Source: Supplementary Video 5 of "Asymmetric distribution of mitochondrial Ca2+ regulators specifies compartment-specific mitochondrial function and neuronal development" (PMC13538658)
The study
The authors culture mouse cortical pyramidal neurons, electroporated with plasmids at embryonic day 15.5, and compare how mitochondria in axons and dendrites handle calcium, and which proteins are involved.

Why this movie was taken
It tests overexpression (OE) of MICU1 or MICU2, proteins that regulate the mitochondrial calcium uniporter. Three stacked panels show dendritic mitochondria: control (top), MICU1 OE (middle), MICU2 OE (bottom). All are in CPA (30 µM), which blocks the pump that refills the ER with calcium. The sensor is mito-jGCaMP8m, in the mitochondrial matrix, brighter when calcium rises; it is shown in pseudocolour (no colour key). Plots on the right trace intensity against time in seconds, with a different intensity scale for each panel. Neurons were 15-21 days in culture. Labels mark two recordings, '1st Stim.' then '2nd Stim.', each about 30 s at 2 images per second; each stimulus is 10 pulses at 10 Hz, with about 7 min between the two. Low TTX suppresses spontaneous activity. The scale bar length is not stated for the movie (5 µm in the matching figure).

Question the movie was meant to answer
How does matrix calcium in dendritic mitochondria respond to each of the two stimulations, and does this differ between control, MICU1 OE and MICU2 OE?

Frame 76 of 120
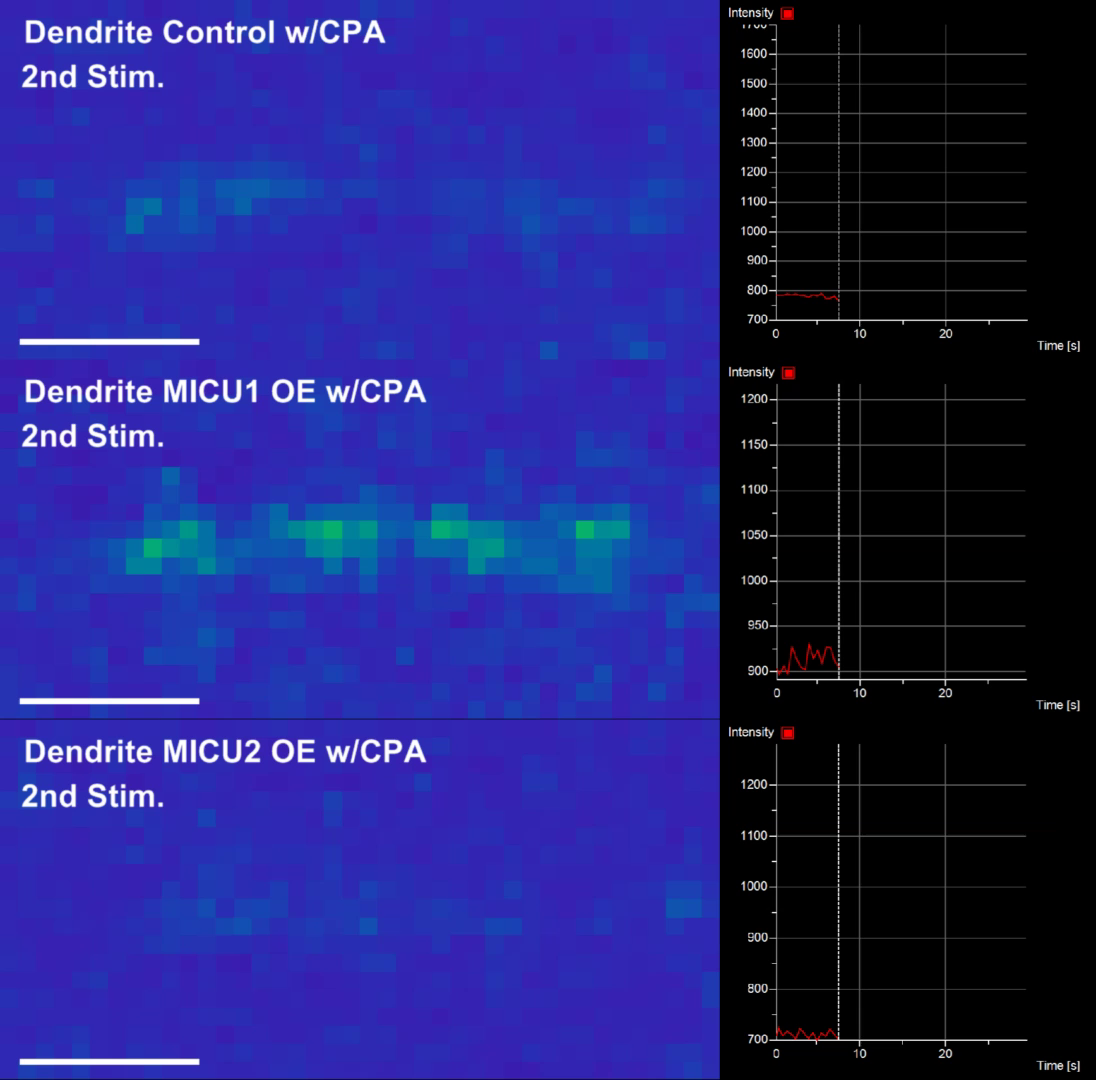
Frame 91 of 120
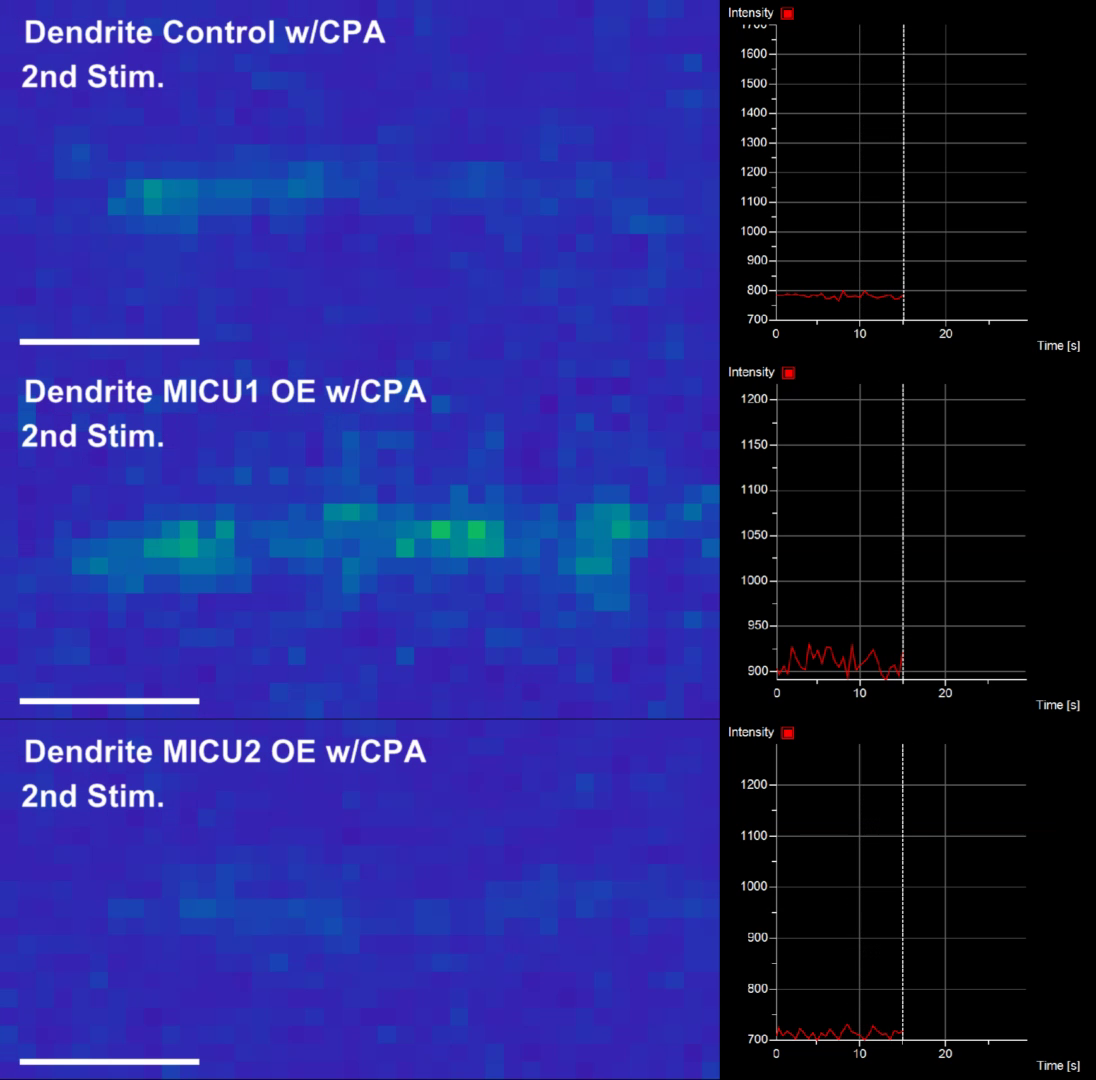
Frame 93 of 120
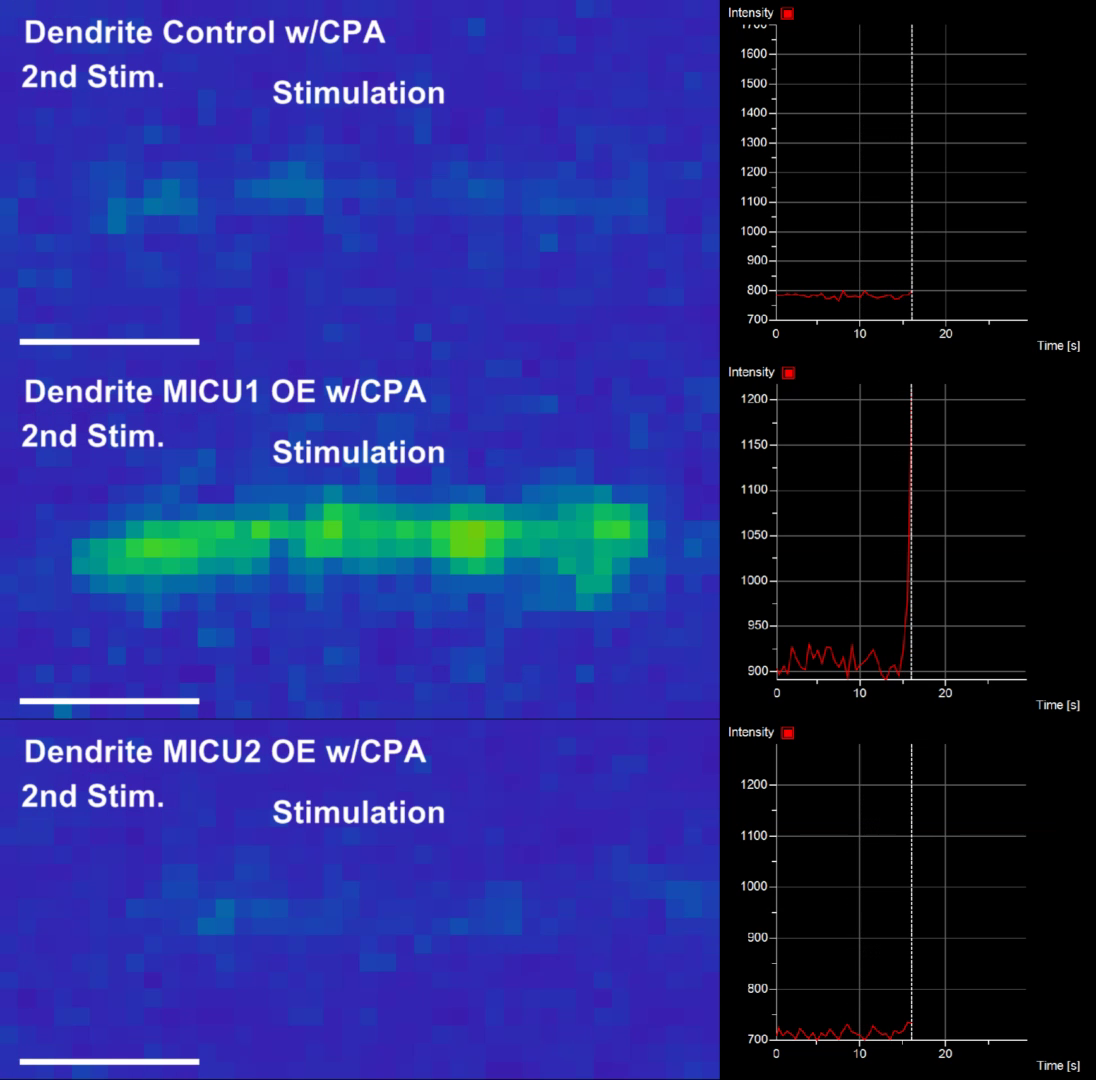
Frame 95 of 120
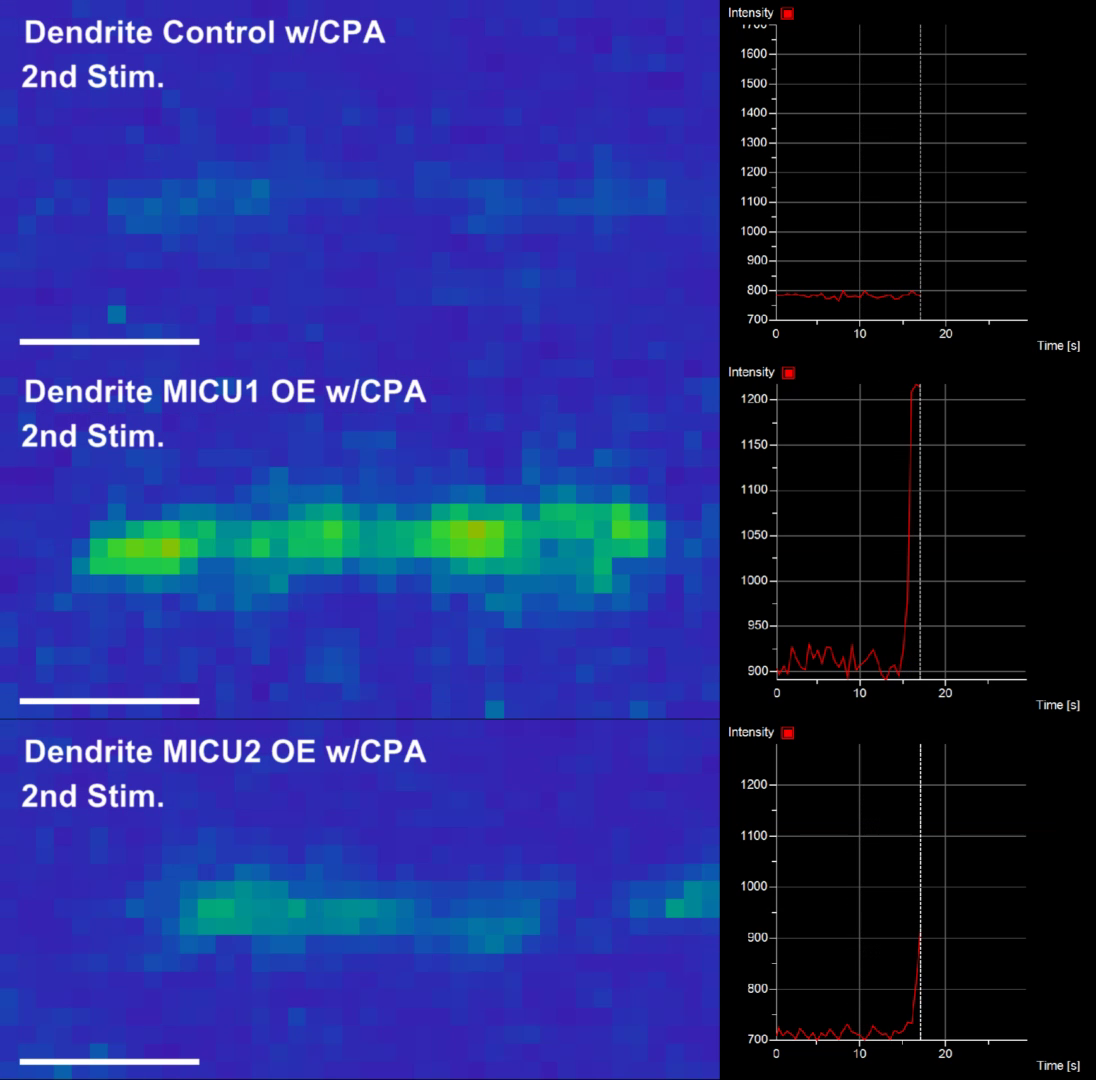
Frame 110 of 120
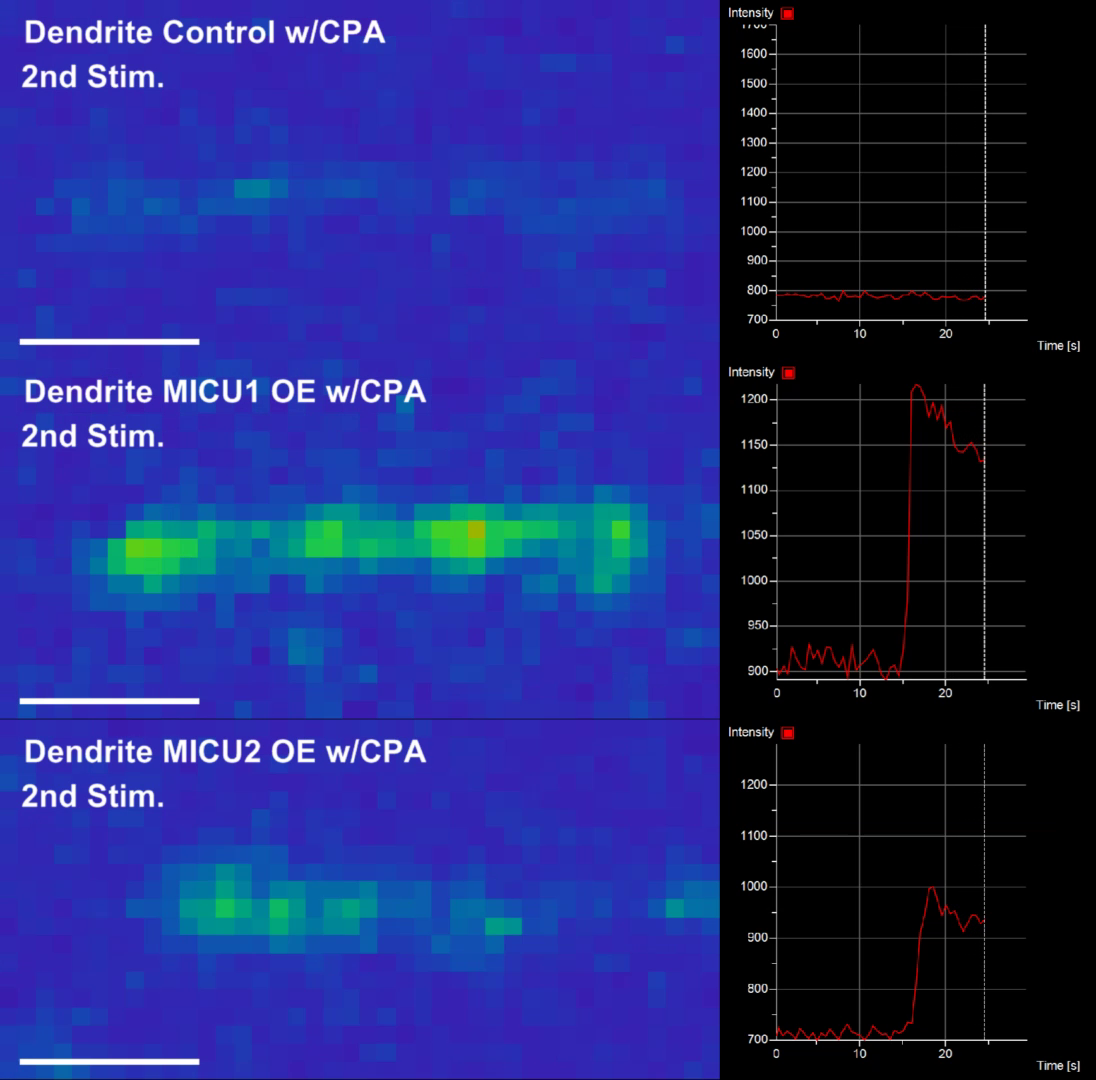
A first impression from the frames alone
Second uptake with MICU2 OE comes as a small step, a pause, then a steep rise that starts after the train. Seen: the first step (about 20 to 25 units at 15.5 s) is about as large as in the first train. Mito-jGCaMP8m then holds near 735 at 16 s instead of reaching about 930, and climbs to 800 and 910 only after the stimulation label has gone. Inference: some calcium entry probably occurred at the usual time, so spikes did not simply start late; a later amplifying step seems delayed by about 1 s. Candidates are a higher uniporter threshold reached only as calcium accumulates, late release from a residual ER store, or spikes continuing after the train. Uptake that accelerates after the drive ends is not obvious from a simple gatekeeping role for MICU2. The first step is barely above noise.

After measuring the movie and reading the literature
A half-second late calcium rise with extra MICU2
In 1 of 1 MICU2-overexpressing dendrite filmed, the second response came about half a second later and about half as large as the first, after a faint early step; a half-second difference between trains also occurred in a control dendrite, and the cause is untested.

Neuronal mitochondria take up calcium through a uniporter gated by MICU1 and MICU2. In dendrites much of that calcium normally comes from the ER. CPA stops the ER refilling, so a second train tests uptake without that store. The first reader saw one MICU2-overexpressing dendrite answer the second train with a small step, a pause, then a steep rise after the train.

What cannot be tested comes first. This cell has no voltage, cytosolic, ER or stimulus-marker signal, and the condition appears in no other movie. The cause stays open.

The numbers hold. Frame by frame the plot gives 720, 735, 735, 806, 904, 939 for frames 91-96, and colour-derived intensities agree. Frames 92 and 93 are each about 3.5 SD above baseline, while background and silent control stay flat. The pause is weaker: one interval at 2 Hz. Only 1 of 3 regions exceeds 3 SD at frame 92, and the other two show no plateau.

Two corrections follow. First, the delay against the same mitochondrion's first train is about 0.5 s, one frame, not 1 s. The first response times 0.55, moved one frame, reproduces the steep part; no shift or two frames is three times worse. Against this, frame 92 is under-predicted by about 3 SD, and the dim extension is delayed by only 0.2-0.3 s. Second, rising after the label is not special: 63% of the first response does so too. Labels also sit one recording frame earlier in the second recordings of Videos 2 and 3.

Other movies set the scale. Of 7 distinct mitochondria answering both trains, 2 differ by half a second: this one and an untreated control dendrite, whose first train was the later. Only this one is later on its second train. The 4 MICU2 recordings half-rise later than 11 of 12 others, but they come from two mitochondria, and the axon's second train was slightly earlier, not later.

I favour late or weak effective drive in this trial, about 45%. A raised MICU2 threshold, as described in PMC7349584, is the main rival at about 30%. Residual ER release, after-spikes or noise share the rest.

The paper reports partial MICU2 rescue as peak height (Fig. 4 legend; Supplementary Fig. 6c), and I found no discussion of timing. Fig. 4 itself was not available. What is left as new is small: a faint step and half-second delay in one dendrite. Onset times across the paper's MICU2 dendrites would settle whether it is general.

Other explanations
1. Higher uniporter threshold or lower gain with extra MICU2, crossed only as cytosolic calcium builds up (about 0.30; untested). For: MICU2 is described as raising the threshold and reducing the gain (PMC7349584). The 4 MICU2 OE recordings half-rise at recording frames 32.75-34.34, later than 11 of 12 distinct other responding recordings. Against: only two mitochondria; the axon's second train was 0.13 s earlier, not later (so 1 of 2 MICU2 OE mitochondria shows a second-train delay); one control is as late as 33.50; axon and dendrite differ in calcium source.
2. Late release from a residual ER store (about 0.10; untested). For: mean dendritic ER signal in CPA stays near -0.65, which does not prove the store empty (Supplementary Fig. 3b,c). Against: the control mitochondrion in CPA does not answer the second train at all.
3. Spikes continuing after the train (about 0.10; untested). Peak cytosolic calcium is similar in both trains in CPA (Supplementary Fig. 3d), but its timing is not shown, nor MICU2 OE cells stated.
4. Foot is noise, giving a simple late rise (about 0.05). Against: 3.6 and 3.5 SD in consecutive frames; for: only 1 of 3 regions exceeds 3 SD at frame 92.
Sensor cooperativity could make any of these look more accelerating (established knowledge; not tested).

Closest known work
Nearest opened: PMC7349584 (passages), a model fitted to HEK293 data, citing Payne et al. 2017 (not opened) that MICU2 raises the calcium threshold and lowers the gain of uniporter opening. Same: weaker, later uptake with more MICU2 would follow (my inference). Differs: knockouts, not overexpression; not neurons; no train-evoked step. Left as new: only the step and half-second delay in one MICU2 OE dendrite, cause unknown.
PMC9604040 (passages): in hippocampal dendrites matrix calcium rises with a delay after cytosolic calcium. Differs: spontaneous events, no MICU2, no CPA.
PMC3567112 (passages): MICU2 knockdown in mouse liver moderately impairs uptake kinetics; opposite manipulation, other tissue.
PMC7055370 (abstract only): MICU1-MICU2 structure and threshold shift.

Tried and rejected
Repeated or spliced frames: none found by frame differences, only the join between recordings. Panel-wide light artefact: rejected. Lag between plot and image: tip readings and pseudocolour agree; reading the finished plot at nominal x positions mis-timed values by about half a frame and was replaced. Pure noise for the foot: unlikely at about 3.5 SD. No shift or a two-frame (1 s) shift: rejected, rms 31 against 10.5. Featureless logistic rise: fits imperfectly, chi-square 24 on 8. Video 4 control axon and Video 2 CPA axon have nearly identical traces, so they were counted as one.

